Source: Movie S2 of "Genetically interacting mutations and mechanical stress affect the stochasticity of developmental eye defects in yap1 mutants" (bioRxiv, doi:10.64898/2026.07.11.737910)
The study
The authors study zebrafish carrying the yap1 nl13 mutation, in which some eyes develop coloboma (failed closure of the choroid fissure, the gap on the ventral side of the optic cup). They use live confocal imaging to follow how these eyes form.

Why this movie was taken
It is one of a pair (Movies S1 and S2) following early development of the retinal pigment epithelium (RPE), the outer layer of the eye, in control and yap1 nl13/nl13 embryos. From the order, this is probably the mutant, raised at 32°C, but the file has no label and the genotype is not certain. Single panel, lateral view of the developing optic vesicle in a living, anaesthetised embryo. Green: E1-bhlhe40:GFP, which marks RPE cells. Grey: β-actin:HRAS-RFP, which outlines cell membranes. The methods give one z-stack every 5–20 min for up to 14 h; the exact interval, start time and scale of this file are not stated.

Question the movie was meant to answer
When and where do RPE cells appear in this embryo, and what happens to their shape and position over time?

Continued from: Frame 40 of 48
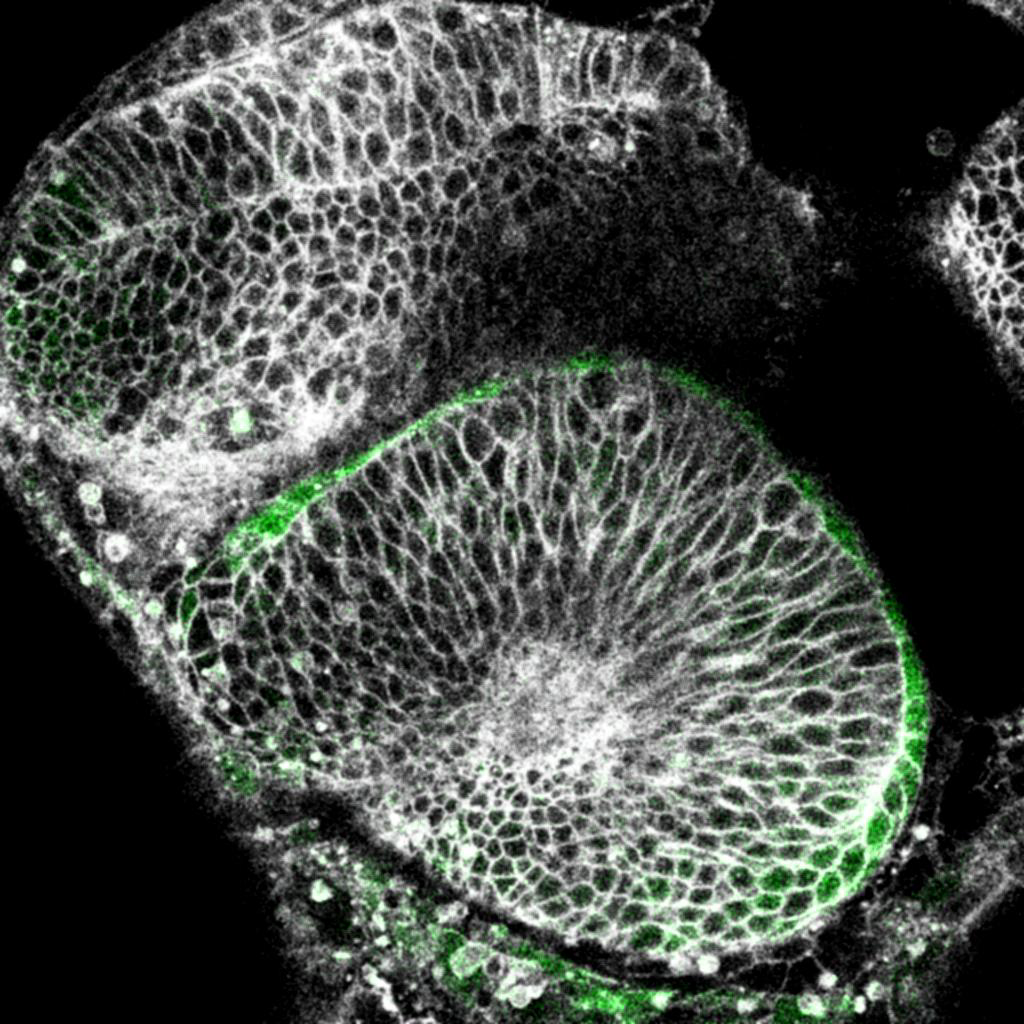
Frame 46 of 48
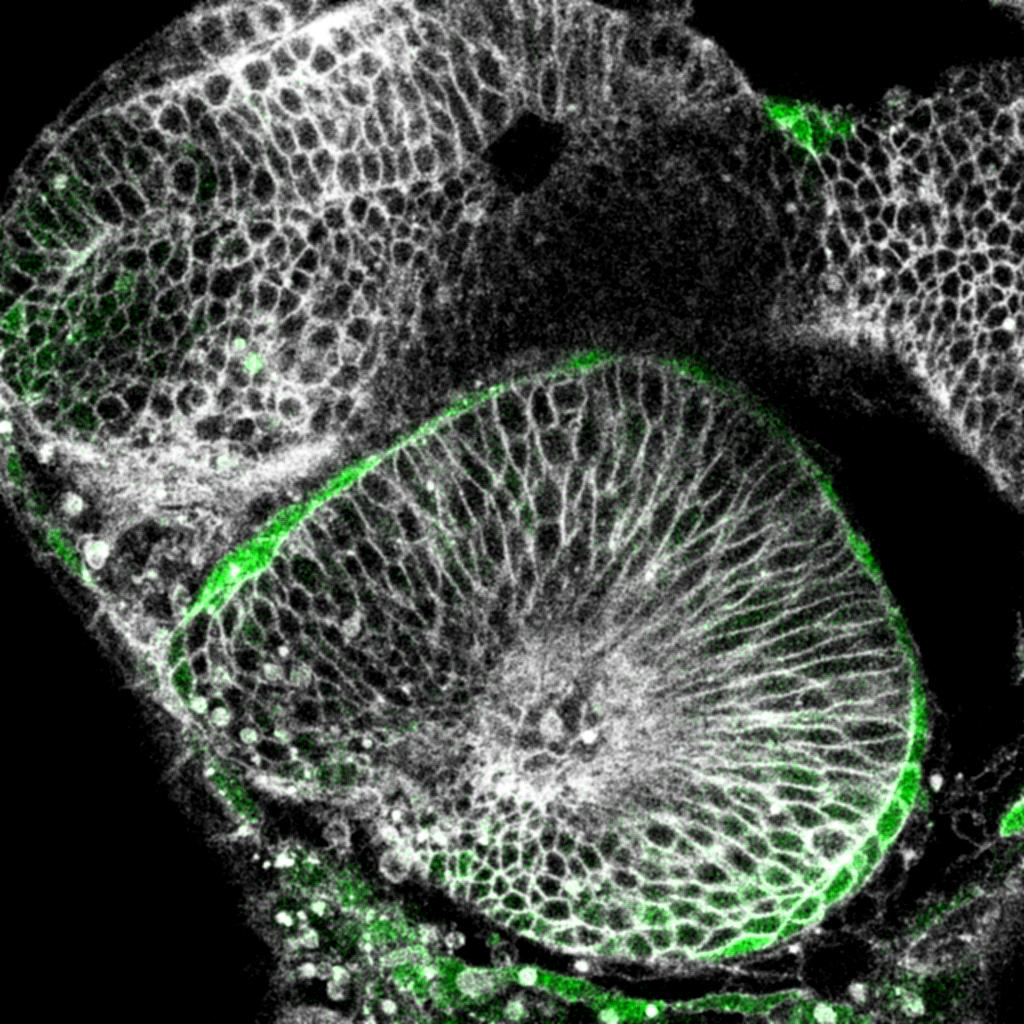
The newest RPE recruits are now flattening, carrying the sheet further beneath the retina. At the ventroposterior rim, the plump E1-bhlhe40:GFP-positive row has become a brighter strip of long, overlapping cells, with a strongly labelled, low cell well onto the ventral margin. Dimmer cells inside it stay polygonal and now reach further ventrally, as expected if they belong to the future ciliary marginal zone, although their fate is unproven. Anteriorly, the bright strip has lengthened to the rim and nearly joins the labelled cells curving around it. Over the back of the eye the sheet is mostly thin, consistent with cells stretching to cover more retina.

Small cells now sit within the retina's membrane-dense centre, so the plane probably reaches the lens–retina interface. On the forebrain midline a cell-free space has widened quickly since about frame 44, probably the brain ventricle opening between the apposed apical surfaces, though a focal shift could exaggerate it. More brain has also come into view, with GFP-positive cells in its surface groove, possibly crest or pineal. If this is the mutant, early flattening and rim wrapping persist; the ventral stretch between the two RPE ends lacks a clear bright sheet, but the fissure cannot be identified here.

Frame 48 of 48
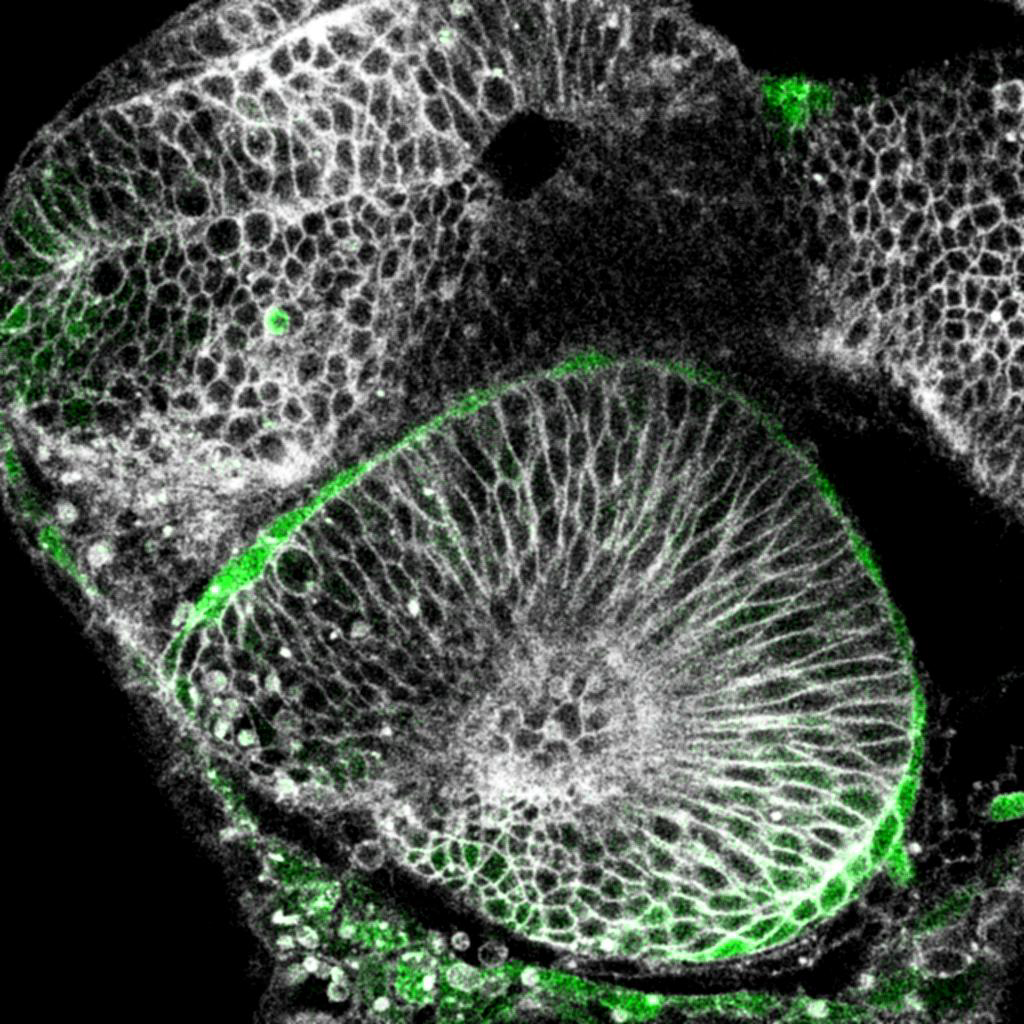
The RPE is consolidating rather than advancing much. At the anterior rim, thin E1-bhlhe40:GFP-positive stretches now nearly close the gap between the bright strip and the labelled cells curving around the corner, as expected if flattened cells extend along the retina. At the ventroposterior rim, recruits remain a low, overlapping row whose ventral limit has hardly moved. A GFP-positive projection appears just outside this row, probably a passing crest cell or an RPE protrusion.

A large round cell directly beneath the anterior RPE fits another apical retinal division. More polygonal cells fill the membrane-dense centre, strengthening the lens interpretation. Nearby, a membrane-dense band reaches a ventral notch between the anterior and posterior retina; this may be the forming fissure, although one plane cannot confirm it.

Only dim, polygonal GFP-positive cells lie near the notch, without a bright flattened sheet. The paired movie, presumably the control, ends with a similar anterior-ventral stretch uncovered, so the gap alone is not evidence of a defect. Its posterior sheet looks thinner, more continuous and further beneath the retina, but two embryos in single planes cannot separate a Yap1 effect from differences in stage or tilt.

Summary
The optic vesicle becomes a cup as two connected cell populations change shape: future retinal cells elongate around a basal centre, while RPE cells flatten over their apical side. At frames 1–4, tightly packed progenitors show no convincing E1-bhlhe40:GFP. Weak signal starts near the cleft's closed end at about frame 6, appears separately in tall posterior-shoulder cells by frames 8–10, and forms a nearly continuous one-cell strip by frame 16. From frame 22 the cells behind the front flatten; over the posterior shoulder the labelled layer loses roughly 40% of its thickness between frames 16 and 40. Tall cells at the posterior rim become labelled by frame 28, flatten by frame 34, and are followed by plumper labelled cells further ventrally at frame 40; these are low by frames 46–48. Anterior RPE turns its rim around frames 37–48. Recruitment, in which more cells accumulate reporter, and spreading by flattening probably both extend the layer; in other zebrafish embryos a limited number of nearly non-dividing RPE cells expand this way (PMC8530511). Round cells at the retina's apical face suggest continued division. The paired movie's clock runs at 15 min per frame; if this file matches, 48 frames span about 11.75 h.

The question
The movie answers this partly. RPE is first detectable around frame 6 on the brain-facing side of the vesicle, although specification was probably earlier. The cells start fairly tall, flatten from frames 16–22, and come to cover the back of the retina and both rims (frames 28, 40 and 48). Flattening follows the advancing edge, as in the known central-to-peripheral order, in which cells at the rims flatten last (PMC8530511). At frame 48 no bright, flat sheet is seen beside the ventral notch, a possible fissure. The paired movie (presumably control) follows the same sequence and also ends with an uncovered anterior-ventral stretch, although its posterior sheet looks thinner, earlier and more continuous. One plane with focal drift cannot give founder number, cell tracks or full coverage. Genotypes are unconfirmed and there is one embryo each, so no yap1 effect can be concluded.

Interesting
1. Dim GFP persists in polygonal cells near the ventral rim and notch (frames 28–48). Near the posterior rim the future ciliary marginal zone is a strong candidate, since this line labels it from 20–22 hpf (PMC8530511), and the paired movie shows fewer such cells there. Late RPE recruits or, near the notch, stalk cells remain possible. Photoconverting them and later staining for RPE and ciliary-margin markers would test this.

2. Small, bright, round bodies gather in the anterior-ventral eye from about frames 25–31 and persist to the end, with more beneath the eye. They could be dying cells or fragments, from normal development, the mutation, or phototoxicity. Confidence is low to moderate. Annexin V or active caspase-3 in imaged and unimaged siblings of known genotype would distinguish these.

3. Weak reporter signal extends beyond the RPE: in the central retina it rises from about frame 13, peaks near frame 22 at about a tenth of the RPE level and mostly fades by frame 34, whereas in the anterior forebrain it keeps rising to frame 48. A faint, transient retinal signal is known for this line (PMC8530511), but the paired movie shows only sparse retinal patches and almost none in the forebrain region sampled. Delayed shut-off of the RPE programme, higher reporter dose or different display settings could explain this. In situ hybridisation for bhlhe40 in genotyped siblings with matched transgene dose would test it.

